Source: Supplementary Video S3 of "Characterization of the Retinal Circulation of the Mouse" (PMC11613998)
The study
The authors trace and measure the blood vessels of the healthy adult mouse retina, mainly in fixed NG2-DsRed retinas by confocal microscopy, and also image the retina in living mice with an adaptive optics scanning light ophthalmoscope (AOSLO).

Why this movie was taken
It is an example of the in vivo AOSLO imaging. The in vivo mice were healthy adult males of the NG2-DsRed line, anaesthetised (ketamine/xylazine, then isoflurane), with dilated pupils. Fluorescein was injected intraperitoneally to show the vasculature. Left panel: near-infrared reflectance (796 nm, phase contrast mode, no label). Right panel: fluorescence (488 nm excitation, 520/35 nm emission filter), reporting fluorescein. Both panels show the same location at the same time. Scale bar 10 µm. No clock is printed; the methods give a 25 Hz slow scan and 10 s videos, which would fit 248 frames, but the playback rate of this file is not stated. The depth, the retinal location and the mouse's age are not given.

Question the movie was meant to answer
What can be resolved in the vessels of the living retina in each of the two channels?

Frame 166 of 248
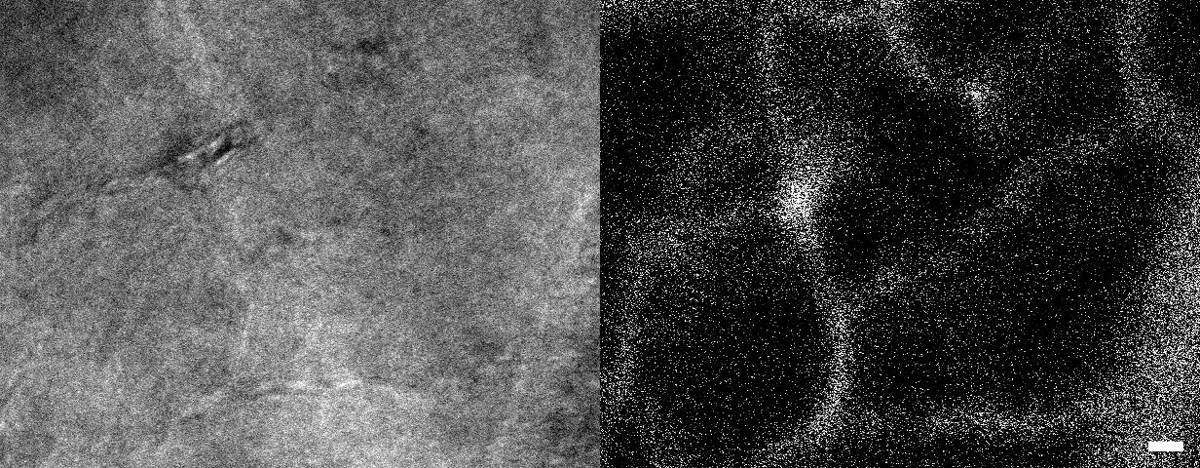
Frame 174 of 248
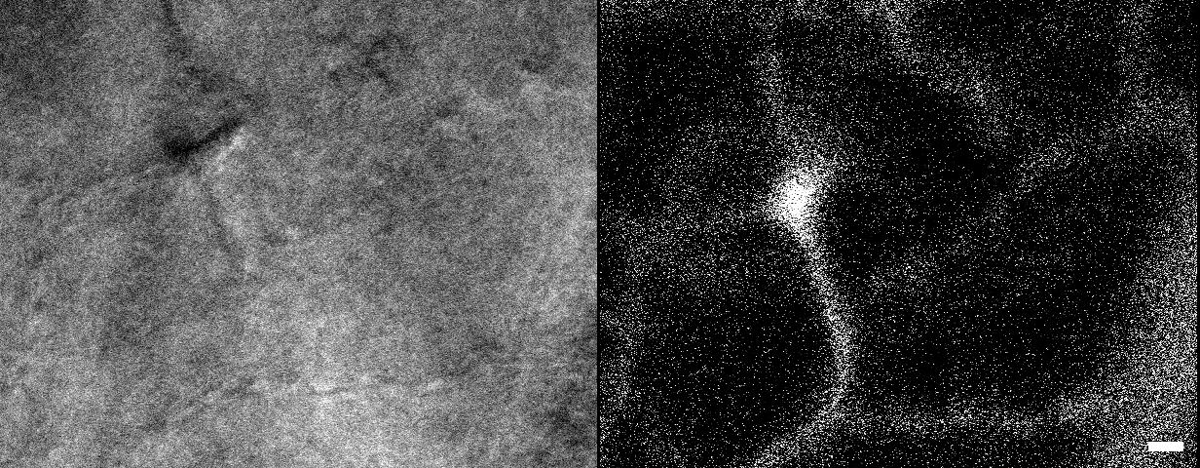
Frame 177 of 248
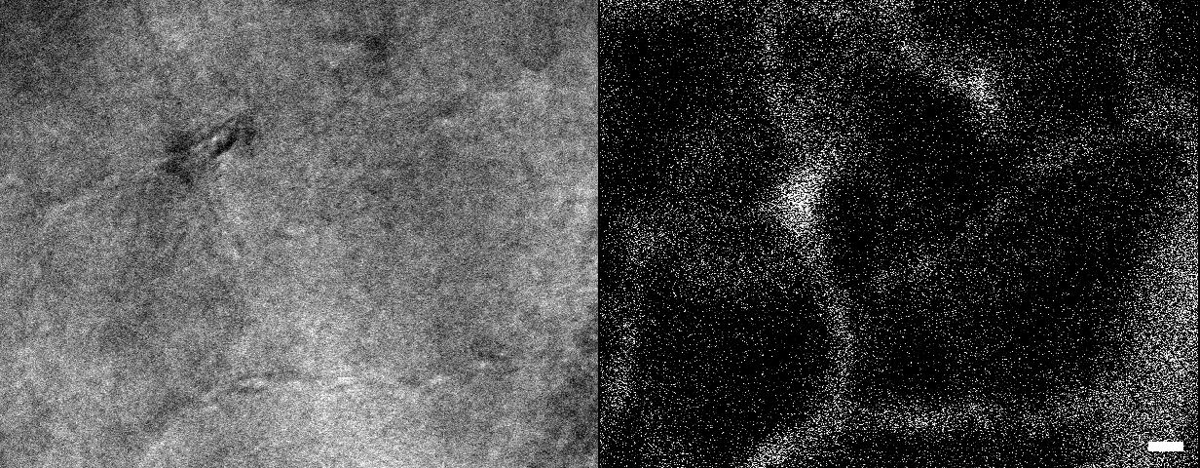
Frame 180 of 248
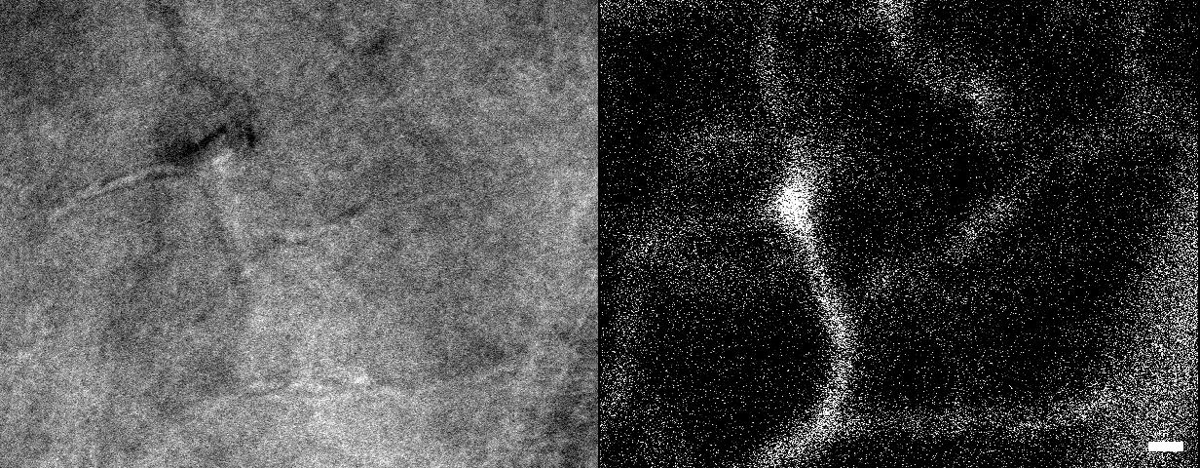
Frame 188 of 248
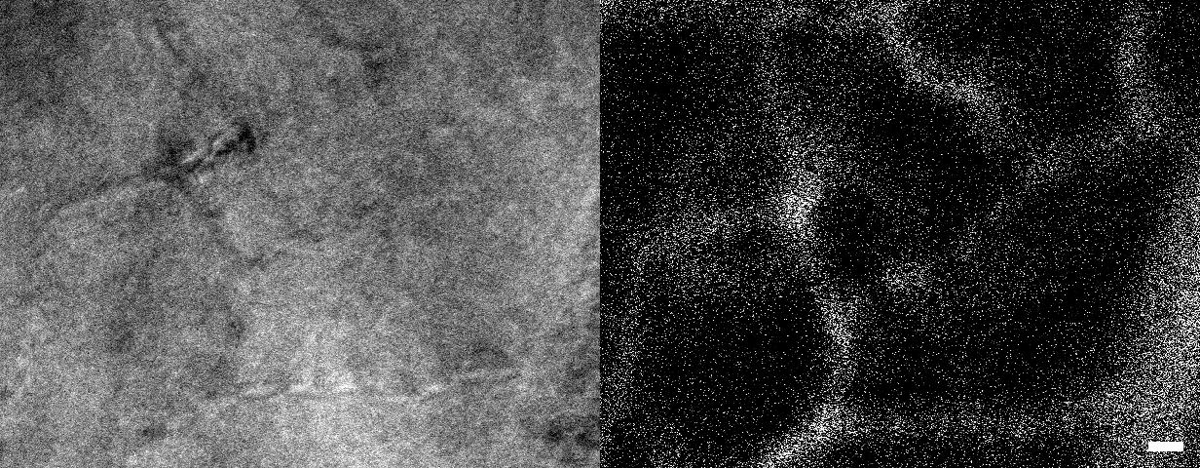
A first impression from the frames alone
Sub-second hold-up and restart of flow in one capillary while neighbours keep flowing. Seen: a dye patch and a matching reflectance feature stay in place over frames 174-177 (about 0.12 s at 25 Hz). At the usual 30-35 µm per frame the contents should have been replaced. The patch then moves on and fresh plasma enters at the fork by frame 180. The main capillary keeps changing throughout. Known: published stalls in healthy mouse retina last seconds to minutes [PMC8842443], so a hold-up this short would be a different class and most surveys would miss it. Inference: a white cell deforming through the far junction, or a brief balance of pressures where two vessels meet. The converging vessel also kept much the same pattern, which points to the shared outlet. Main doubt: the patch could be another fixed bright feature, like the one near the fork, lit by passing plasma.

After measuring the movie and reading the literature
One retinal capillary halts for a tenth-second
In one living mouse retina, the blood in one tiny vessel almost stopped once for about 0.12 seconds and then restarted, while two nearby vessels showed no such stop.

What could not be tested comes first. There is no white-cell label, no fast line scan and no second flow movie (0 of 2), so neither cause nor frequency is known. The claim rests on 1 event in 1 of 8 vessel segments of one mouse.

Blood in a retinal capillary normally moves on far enough between frames to look new. In the oblique capillary the dye pattern advances 108-118 px per frame, about 35 µm, or about 0.9 mm/s if the file runs at 25 Hz. Recovering this flow is the positive control.

Frames 174 to 177 stand out. The pattern stays put for three successive intervals: zero-shift correlations are 0.60, 0.67, 0.57 in fluorescence and 0.63, 0.61, 0.52 in reflectance, where the mean is near zero. It is the top window of 245 in each channel, and 0 of 4,000 shuffles match it. The contents crept about 2-3.5 µm when about 100 µm was due, then restarted in steps. The first reader saw the far patch; most of the segment was held, clearly in reflectance (5 of 6 parts), less uniformly in fluorescence.

Frames are not duplicated and noise does not repeat. A regular cell train stepping by one spacing is a real hazard. It makes frames 50-51 ambiguous and leaves a 0.40 normal-shift peak at 175-176, but zero shift wins in all three pairs and both channels. The bottom, upper and left vertical vessels show no hold. The converging vessel's similarity is not significant, so a shared-outlet block is unsupported. Against strict confinement, the left branch kept its fluorescence pattern (0.65) but not its reflectance pattern (0.08). A blind local map did not single out the event.

Why it stopped is inference. A squeezing cell fits the slow forward creep and the dim stretch behind a bright one. But no white cell can be recognised, and the near part is equally dim at frame 182 with normal flow. A brief pressure balance is not excluded.

The source paper does not mention it; its in vivo videos were averaged for anatomy. The nearest paper opened, PMC8842443, reports one-branch reversible stalls in healthy mouse retina lasting generally seconds to minutes. In cortex most stalls are short, but the detection floor was 1.75 s (PMC10495839). What is left as new is the duration, near 0.1 s; one relevant line-scan paper could not be opened. A new, very short case of a known kind.

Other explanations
1. Fixed bright feature lit by passing plasma. Against: time-mean removed, both channels agree, most of the vessel matches. For: fluorescence frame 26 resembles the hold at r=0.71 (next 0.58); best other NIR frame 0.50. About 2%.
2. Repeated or averaged frames. Against: ordinary noise correlation; bottom and upper vessels change. Under 1%.
3. Aliasing of a regular cell train. For: spacing ghosts near 120 px exist, and the normal-shift fluorescence peak at 175-176 is still 0.40. Against: it is 0.15 and 0.21 in the other two pairs and about 0.1-0.3 in NIR, while zero shift gives about 0.6 in both; the 174-177 match persists. About 6%.
4. Heartbeat, breath or eye motion. For: left branch fluorescence also held (0.65). Against: its NIR did not (0.08), other vessels did not hold, and there is one secure event in 248 frames. About 4% as sole cause.
5. Given a true stop, a brief pressure balance between the ends, no plug. For: forks at both ends, low-dye blood had entered. Against: converging (0.19/0.22) and downstream (-0.02/0.39) holds are not significant, though the NIR values there are mildly raised (each ranked 7th of 245). About 35%, not excluded.
6. Pericyte constriction. Against: on and off within 0.2 s is too fast (established knowledge). About 2%.

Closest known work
NEAREST, opened: PMC8842443. Same kind of instrument and tissue. 9 stalls in 589 euglycaemic mouse capillary segments; 'a single stuck cell halts flow in an entire branch'; always reperfused. Same: reversible one-branch stop. Differs: 'generally seconds to minutes'. What is left as new: one event more than ten times shorter, seen in two channels.
PMC10495839 (opened): mouse cortex; most stalls under 8 s and missed by slower methods; shortest listed 1.75 s.
PMC12340613 (opened): cortex; brief stalls of a few seconds lower oxygen.
PMC13334891 (opened): review; brief stalls resolve spontaneously; leukocytes and stiff red cells as causes; no sub-second figure in passages returned.
PMC6516827 (opened): 15 kHz mouse retinal velocimetry; no brief stop in passages returned.
PMC6592569 (opened) and PMC13622144 (opened, abstract only): flow mapping; no brief stop in passages returned.
PMC3935927 (not opened): red-cell aggregates in human retina.
PMC5102544 (not available): mouse line-scan flux paper; could contain such pauses. From memory only, a lead: 1990s line-scan studies of cortical capillaries described brief stalls.

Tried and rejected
Duplicate frames and shared noise (rejected). Fixed feature (rejected, although fluorescence frame 26 resembles the hold at 0.71). Whole-field slow-down (rejected: bottom, upper and left vertical vessels do not hold). Converging vessel also held: not significant (0.19/0.22), so a shared-outlet block is unproven. Left branch: fluorescence 0.65 (rank 1) but NIR 0.08, combined score not significant; not accepted, and noted as counter-evidence to strict confinement. Visible white cell: none identified. Frames 50-51 as a second stall: ambiguous through aliasing. Local similarity maps as a blind detector: did not single out this event. Velocity of neighbours: no clean flow peak could be recovered in them, so for them only absence of a hold is tested. Synthetic injected hold: not run.

